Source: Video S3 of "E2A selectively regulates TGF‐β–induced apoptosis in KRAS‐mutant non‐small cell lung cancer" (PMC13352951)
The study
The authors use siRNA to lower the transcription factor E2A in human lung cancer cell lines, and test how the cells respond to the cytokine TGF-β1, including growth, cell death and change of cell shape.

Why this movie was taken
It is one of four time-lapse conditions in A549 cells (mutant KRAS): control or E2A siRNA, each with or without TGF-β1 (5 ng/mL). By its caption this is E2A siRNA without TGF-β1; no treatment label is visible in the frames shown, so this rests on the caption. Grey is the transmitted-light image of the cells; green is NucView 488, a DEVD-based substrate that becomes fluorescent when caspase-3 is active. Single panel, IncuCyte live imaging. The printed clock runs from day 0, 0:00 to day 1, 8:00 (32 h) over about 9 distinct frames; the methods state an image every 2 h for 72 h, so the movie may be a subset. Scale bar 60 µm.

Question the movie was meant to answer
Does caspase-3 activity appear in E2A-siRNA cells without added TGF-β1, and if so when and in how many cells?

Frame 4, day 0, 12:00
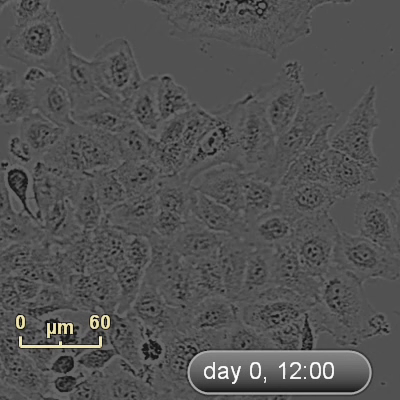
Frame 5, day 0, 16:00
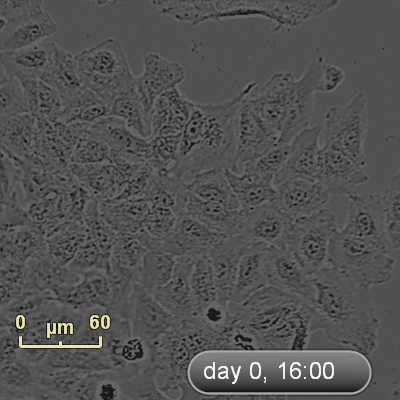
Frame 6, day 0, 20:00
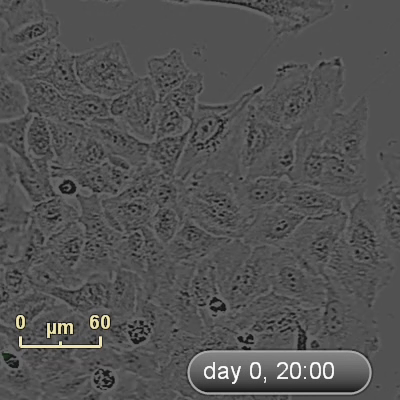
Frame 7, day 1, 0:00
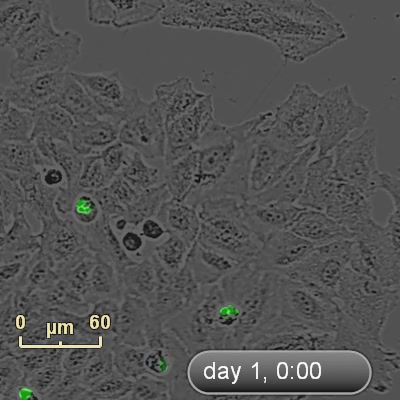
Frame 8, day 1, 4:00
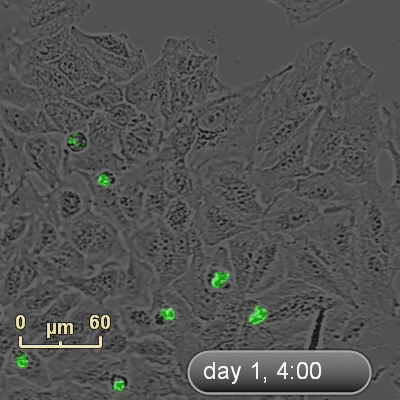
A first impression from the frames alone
Slow, ordered chromatin rearrangement (rosette, then ring, then separated clumps) hours before detectable caspase-3 activity. Seen: one cell holds a rosette-like dark mass at 12 h. A cell at nearly the same place has a hollow ring of clumps at 16 h and separated clumps at 20 h, with NucView signal probably following by 24 h. A neighbour goes from a solid mass (16 h) to an open ring (20 h), then is probably positive at 24 h. Known: in other systems apoptotic chromatin can pass through ring, necklace and collapse stages, and chromosomes in prolonged mitosis can scatter through loss of cohesion. Inference: the order seems to repeat in more than one cell, so this may be a slow pre-executioner state or an arrested mitosis failing before death. The cells lack the bright halo of the clearly rounded mitotic pairs at 8 and 24 h, which is unusual for routine mitosis. Control siRNA also has unlabelled clumped cells, so the state itself need not depend on E2A; what may differ is how often it ends in caspase-3 activity.

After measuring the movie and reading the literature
Shrunken, clumped cells glow green hours later
In one field of lung cancer cells given E2A siRNA, six of six shrunken, clumped cells whose fate could be followed lit up with a death-enzyme dye 4 to 12 hours later; this looks like ordinary cell death with a late dye signal, not an ordered rearrangement of chromosomes.

What cannot be tested comes first: there is no DNA label, mitotic marker, membrane dye or inhibitor, and only one frame every 4 h. The cause of the lag, and any chromatin stage, are therefore inference.

What is seen is simple. Low in the island, E2A-siRNA A549 cells without added TGF-b become compact and dark between 12 and 24 h. Caspase dye is undetectable through 16 h and a trace in one edge cell at 20 h. The stage jumps by up to ~40 um, so frames were registered first. Six of six clumped cells with a known fate end green, four followed without a gap; links are 4-22 px and the nearest other tracked cell is 30 px or more away. Green comes 4 h (two cells) to 8-12 h (four cells) after the first dark frame. Five other dark objects, mainly dividing-looking cells, never turn green and are flat or gone by the next frame. Two late clumped cells have no fate, and some tracks were noticed because of their outcome, so 6/6 is not a rate.

The 'ordered rearrangement' fails. Rosette-ring-spread occurs in one of six; two go solid-to-ring, one starts as fragments, two start as small rings. The five cells measured do have a bright rim. They measure 13.5-19.5 um, against 22.5-25.5 um in four of five mitotic cells; the fifth overlaps. A brief or failed mitosis before death remains possible.

The best explanation is ordinary apoptosis whose shape change shows before enough cleaved dye has bound DNA. Green starts faint and brightens in three of three cells caught faint. Three cells that darkened at 12, 16 and 20 h are first green together at 24 h, hinting at a detection limit; two other cells deviate from that timing, and 8-12 h is long for dye lag alone. One clumped group with control siRNA plus TGF-b also stayed unlabelled from 8 to 16 h and was green at 20 h, so E2A loss is probably not required. Fate could not be compared fairly between control and E2A siRNA.

The paper counts positive cells per condition; Fig. 4B shows unlabelled clumped cells beside green ones without comment. It gives no single-cell timing. Compaction before NucView is published in neurons, and label-free shape is known to be an earlier sign than Annexin-V in melanoma. What is left is a caution: in this field, NucView counts at a given hour miss some cells that already look dead.

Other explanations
1. Arrested or failed mitosis then death (about 12%). For: rosette look of A (12 h) and B (16 h); a short mitosis is missed at 4 h sampling; one mitotic cell is as small. Against: no plate or full-size rounded phase in 6 of 6; the other round dark pairs in the field flatten within 4 h; C and D lie where flat, interphase-looking cells stood 4 h before (link inferred). Phospho-H3 test not possible.
2. True slow pre-caspase chromatin compaction (about 8%). For: long NucView-negative interval; precedent in neurons (PMC9359995). Against: no DNA marker, no common order (1 of 6), whole-cell shrinkage already present.
3. Caspase-low or secondary-necrotic death with late passive dye entry (about 7%). For: a minor late NucView rise by diffusion is reported in necrotic-like neurons; would explain the long lag. Against: the signal becomes as bright as other positives here. Not testable without a membrane dye.
4. Different cells at successive times (about 3% for the set). Against: checks. Weakest links: the gaps in B and D, and 19-22 px steps in A.

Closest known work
Nearest opened: PMC9359995: in cultured cortical neurons chromatin compaction precedes NucView-detected caspase-3 activity, in five stages. Same: condensed state before NucView, same dye. Differs: neurons, staurosporine, labelled histone, short live imaging (6.5 h). Left as new: only the 4-12 h interval in six A549 cells, which reporter lag could explain.
PMC10563152 (opened): Annexin-V gives an inconsistent, late indication of apoptosis compared with apoptotic bodies in label-free video. Same principle; differs: melanoma, another marker.
PMC4951272 (opened): FSTL1 knockdown in lung cancer cells gives mitotic arrest then caspase-3/-9 activation; nearest to the mitotic rival; other gene, detailed work in H460.
PMC10329692 (opened): reversible blebbing and nuclear condensation before cytochrome c release, neuronal cells.
PMC2713420 (opened): nuclear events that depend on caspase-3; returned passages do not describe ring/necklace stages.
PMC3492190 (not opened; search hit): cohesion fatigue in prolonged mitosis. The ring/necklace/collapse scheme was not found in searches; established knowledge only.

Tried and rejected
Raw-coordinate tracking (stage jumps up to 54 px) replaced by registration; phase correlation cross-checked by brute-force correlation. High hard display cut-off for green rejected because a value of 17 is displayed. Fixed order tested in six cells: 1 of 6. Missing halo tested in five cells: rejected. 'All dark cells become green' tested: 0 of 5 other dark objects do. In the main movie the automatic backward search found a dark predecessor for 3 newly or already green detections, green for 6, none for 2 and out of frame for 7, so it misses tracks with looser shapes. Edge cell G: 24 to 28 h holds, but its 28-32 h link was swapped with another edge object and is not used. Comparing clumped-cell fate between control and E2A siRNA: unreliable (different scale and contrast, mitotic cells mixed in, crowding). One search found no E2A-mitosis link in lung cells.

